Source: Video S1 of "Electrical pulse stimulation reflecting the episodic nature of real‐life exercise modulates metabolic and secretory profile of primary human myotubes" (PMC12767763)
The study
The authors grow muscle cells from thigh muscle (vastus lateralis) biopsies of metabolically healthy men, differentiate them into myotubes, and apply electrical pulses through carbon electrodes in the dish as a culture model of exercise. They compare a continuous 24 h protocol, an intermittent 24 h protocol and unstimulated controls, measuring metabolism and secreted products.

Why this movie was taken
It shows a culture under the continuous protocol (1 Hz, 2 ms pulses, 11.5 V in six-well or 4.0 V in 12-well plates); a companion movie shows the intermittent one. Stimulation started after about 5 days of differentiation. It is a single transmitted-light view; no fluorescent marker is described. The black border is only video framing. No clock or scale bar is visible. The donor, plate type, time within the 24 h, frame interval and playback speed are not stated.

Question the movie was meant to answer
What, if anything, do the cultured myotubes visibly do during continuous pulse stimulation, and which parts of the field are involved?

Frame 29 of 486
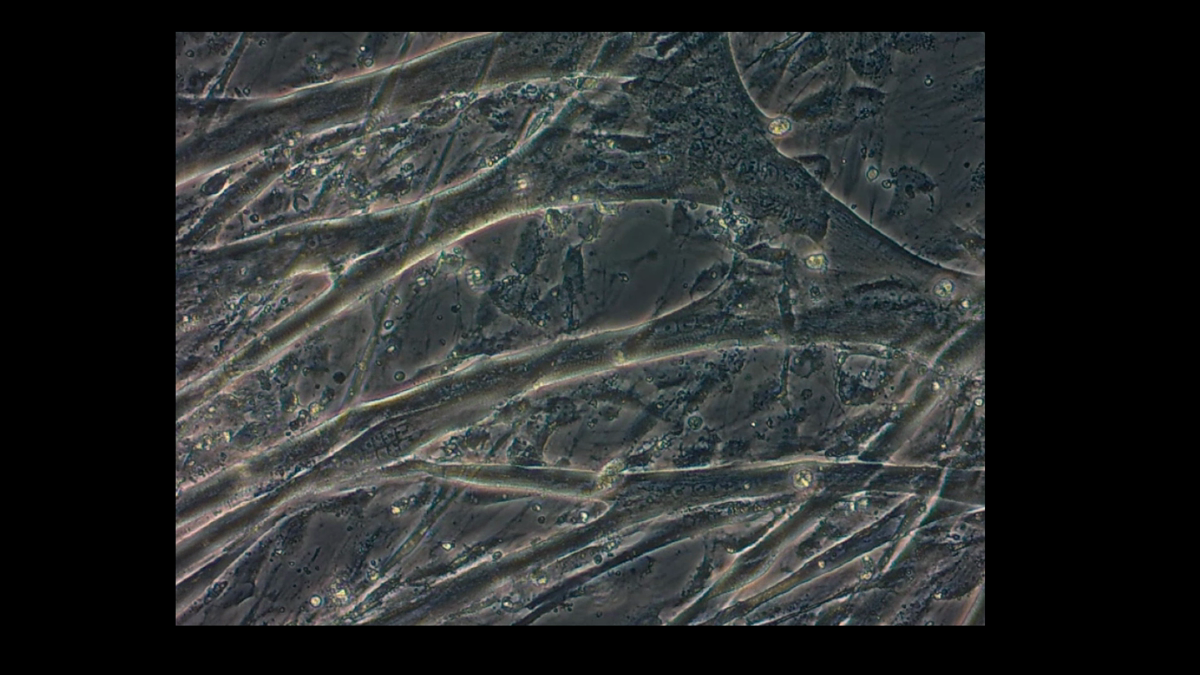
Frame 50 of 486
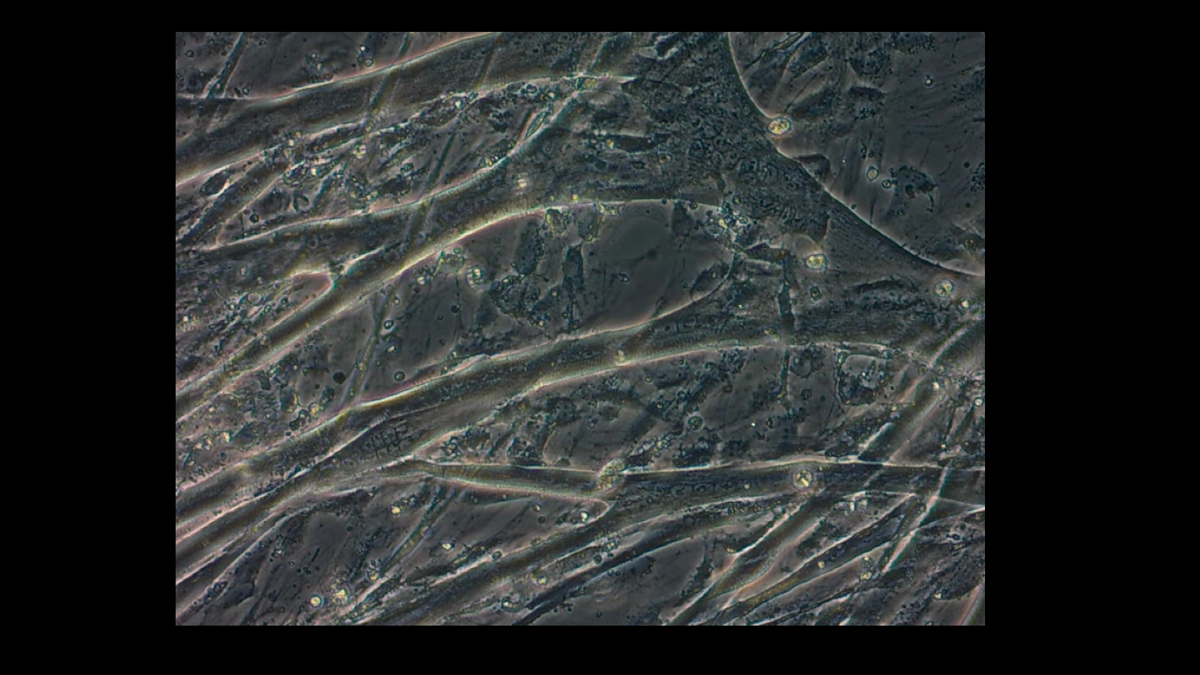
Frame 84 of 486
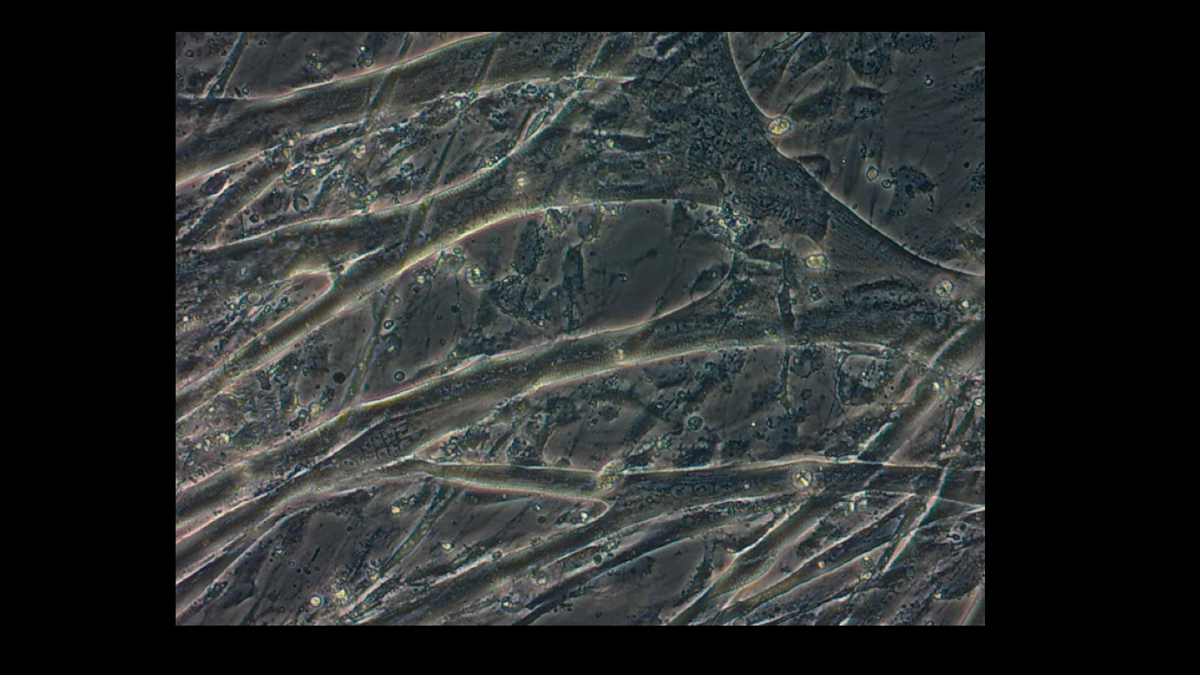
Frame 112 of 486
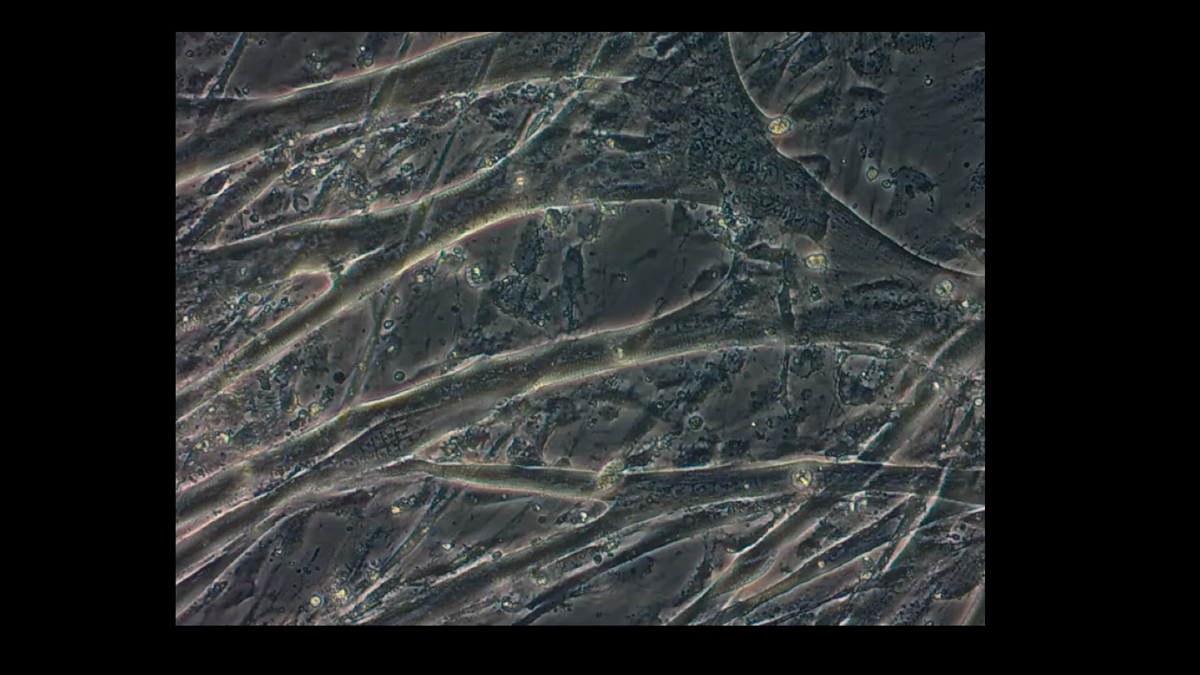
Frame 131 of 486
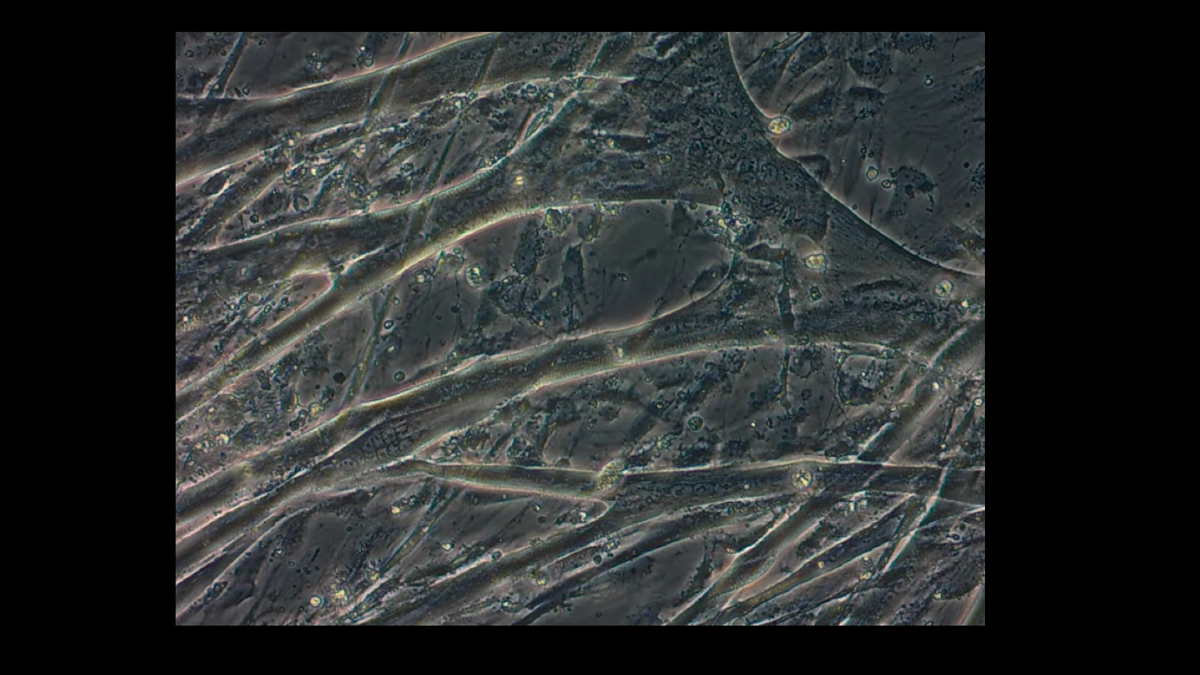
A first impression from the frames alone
Segments of one myotube do different things in the same twitch: the middle shortens and widens, the far stretch lengthens slightly, the sheet is carried. In the kymograph the upper border shifts at every beat while the lower border stays almost straight, so the cell widens locally and does not slide as a whole. My earlier notes have the middle segment shortening by under one per cent, the stretch away from the sheet lengthening slightly and the sheet moving almost as one piece. In muscle generally, stronger segments in series stretch weaker ones. I infer that one syncytium exposed to one pulse contains units of unequal strength or unequal anchorage, so some segments may be stretched while active. Directions are fairly sure; strain sizes are not.

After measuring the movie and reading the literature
Parts of one muscle cell stretch while others shorten
In one stimulated human muscle cell, the middle shortened by under one per cent at all 12 twitches measured and a broad sheet-like end was pulled along, while one branch near the picture's edge and the outer side of the sheet grew slightly longer, as expected of a muscle cell held to a dish at several points.

The claim needs four tests: lengthening beyond noise, beyond uniform shortening, across the width of the cell, and in the sarcomeres themselves. The first two passed. The third passed for the upper arm and outer sheet. The fourth came out against lengthening in the lower arm. A fifth, whether lengthened parts are active, cannot be run: there is no calcium signal.

In 1 myotube, over 12 twitches, the middle shortened 0.4-0.85% every time and widened 1.2-1.5% where its arms flare into the sheet. The near sheet was carried about 1 px with no resolved strain, while its outer side lengthened 0.38% in 12 of 12 beats. The far upper arm lengthened 1.1% in 12 of 12, on 7 of 9 parallel lines, with agreement from block matching and texture spacing (11 of 12). Between beats there was almost nothing.

Several results narrow the first reader's claim. The lower far arm is mixed: one patch lengthens 0.6%, its neighbour shortens 0.2%, and the net +0.2% is close to what blur alone can give. Cross-striations measurable in that arm shorten by 0.8-1.7%, 0 of 12 positive, with a synthetic stretch correctly recovered; flow agrees at x80-120 and disagrees at x65-110. The lower border also moves, so the kymograph alone did not show widening. Of 3 myotubes measured in this movie, only this one shows clear lengthening stretches.

Imposed uniform shortening never reads as lengthening, so drift is excluded. Tilting in depth and overlapping cells at the crowded left edge remain possible.

The likely cause (inference) is ordinary: a cell held at several points cannot shorten everywhere, so weaker, slacker or non-contractile parts are pulled out. Unequal strength and unequal anchorage cannot be separated here; a whole-muscle model produces lengthened sections from side connections alone. 'Stretched while active' is untested, and not supported where striations could be measured. Video S2 also has series shortening and lengthening along 3 of 3 lines, in 3 of 3 twitches, though cell identity along the lines is unproved.

The source paper says only that contractions are visible; Fig. 1, Fig. 5, the graphical abstract and the supplement passages show no motion. The nearest known paper reports lengthening lesions beside shortening sarcomeres in stimulated C2C12 myotubes. What is left as new is one beat-consistent strain profile in a human primary myotube: a known kind, of modest interest.

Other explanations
1. Uniform shortening plus drift: excluded for this cell. An imposed uniform -0.5% reads as shortening in every segment (-0.22 to -0.53%), never as lengthening. <3%.
2. Focus change or tilting in depth: simulated blur plus gain gives at most 0.14%, small against +1.1% (upper arm) but close to the lower arm's net +0.19%. Sharpness is unchanged in the upper far arm (1.01-1.04). True tilt was not testable in one plane. About 8% for the upper arm, 30% for the lower arm's net value.
3. Texture of debris or another cell at the crowded left edge: lengthening is seen on 7 of 9 lines across the upper arm in 12/12 beats, which makes a single debris patch unlikely, but cell identity there is not proved. About 15%. The outer-sheet lengthening does not depend on it.
4. Active striated segments being stretched: not supported; the measured striations shorten in 12/12 beats.
5. Video compression: unlikely; flow, block matching and texture spacing agree for the upper arm.

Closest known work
Nearest, opened: PMC4726327 ('Breaking sarcomeres by in vitro exercise', 2016). Pulse-stimulated C2C12 myotubes: lesions lengthen while neighbouring sarcomeres shorten during tetanus (23 cells), and attached myotubes 'do not shorten across their entire length during contraction'. Same: shortening and lengthening in series in a stimulated, attached myotube. Left as new: a beat-by-beat twitch strain profile over tens of pixels in one human primary myotube, without a lesion marker.
PMC13574337 (opened): iPSC cardiomyocyte sarcomeres in tug-of-war, overextending more often on stiff substrates and largely stochastically; here skeletal, coarser, and fixed from beat to beat.
PMC7351515 (opened): whole-muscle model; an active isometric muscle has lengthened sections from side connections with identical sarcomere properties; anchorage alone can suffice.
PMC3534077 (opened): C2C12 at 1 Hz, contraction scored as shortening between two points; no strain map.
Other search hits were read as openings only.

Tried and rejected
Kymograph as proof of widening: rejected, an oblique border sliding sideways contributes. Axial strain without curvature: replaced by arc length, lowering the far upper arm from about +1.7 to +1.1%. Phase correlation failed on a software argument; replaced. Fixed-axis strain map too noisy. First striation attempt without a control superseded by a check, which has a synthetic-stretch control. A check returned nothing and was re-run as checks. 'Striated far stretch is lengthened', offered as the novel case in my first version: withdrawn for the lower arm after checks. Weak events in Video S2 about every 136 frames: 0.05 px median, treated as likely compression events.

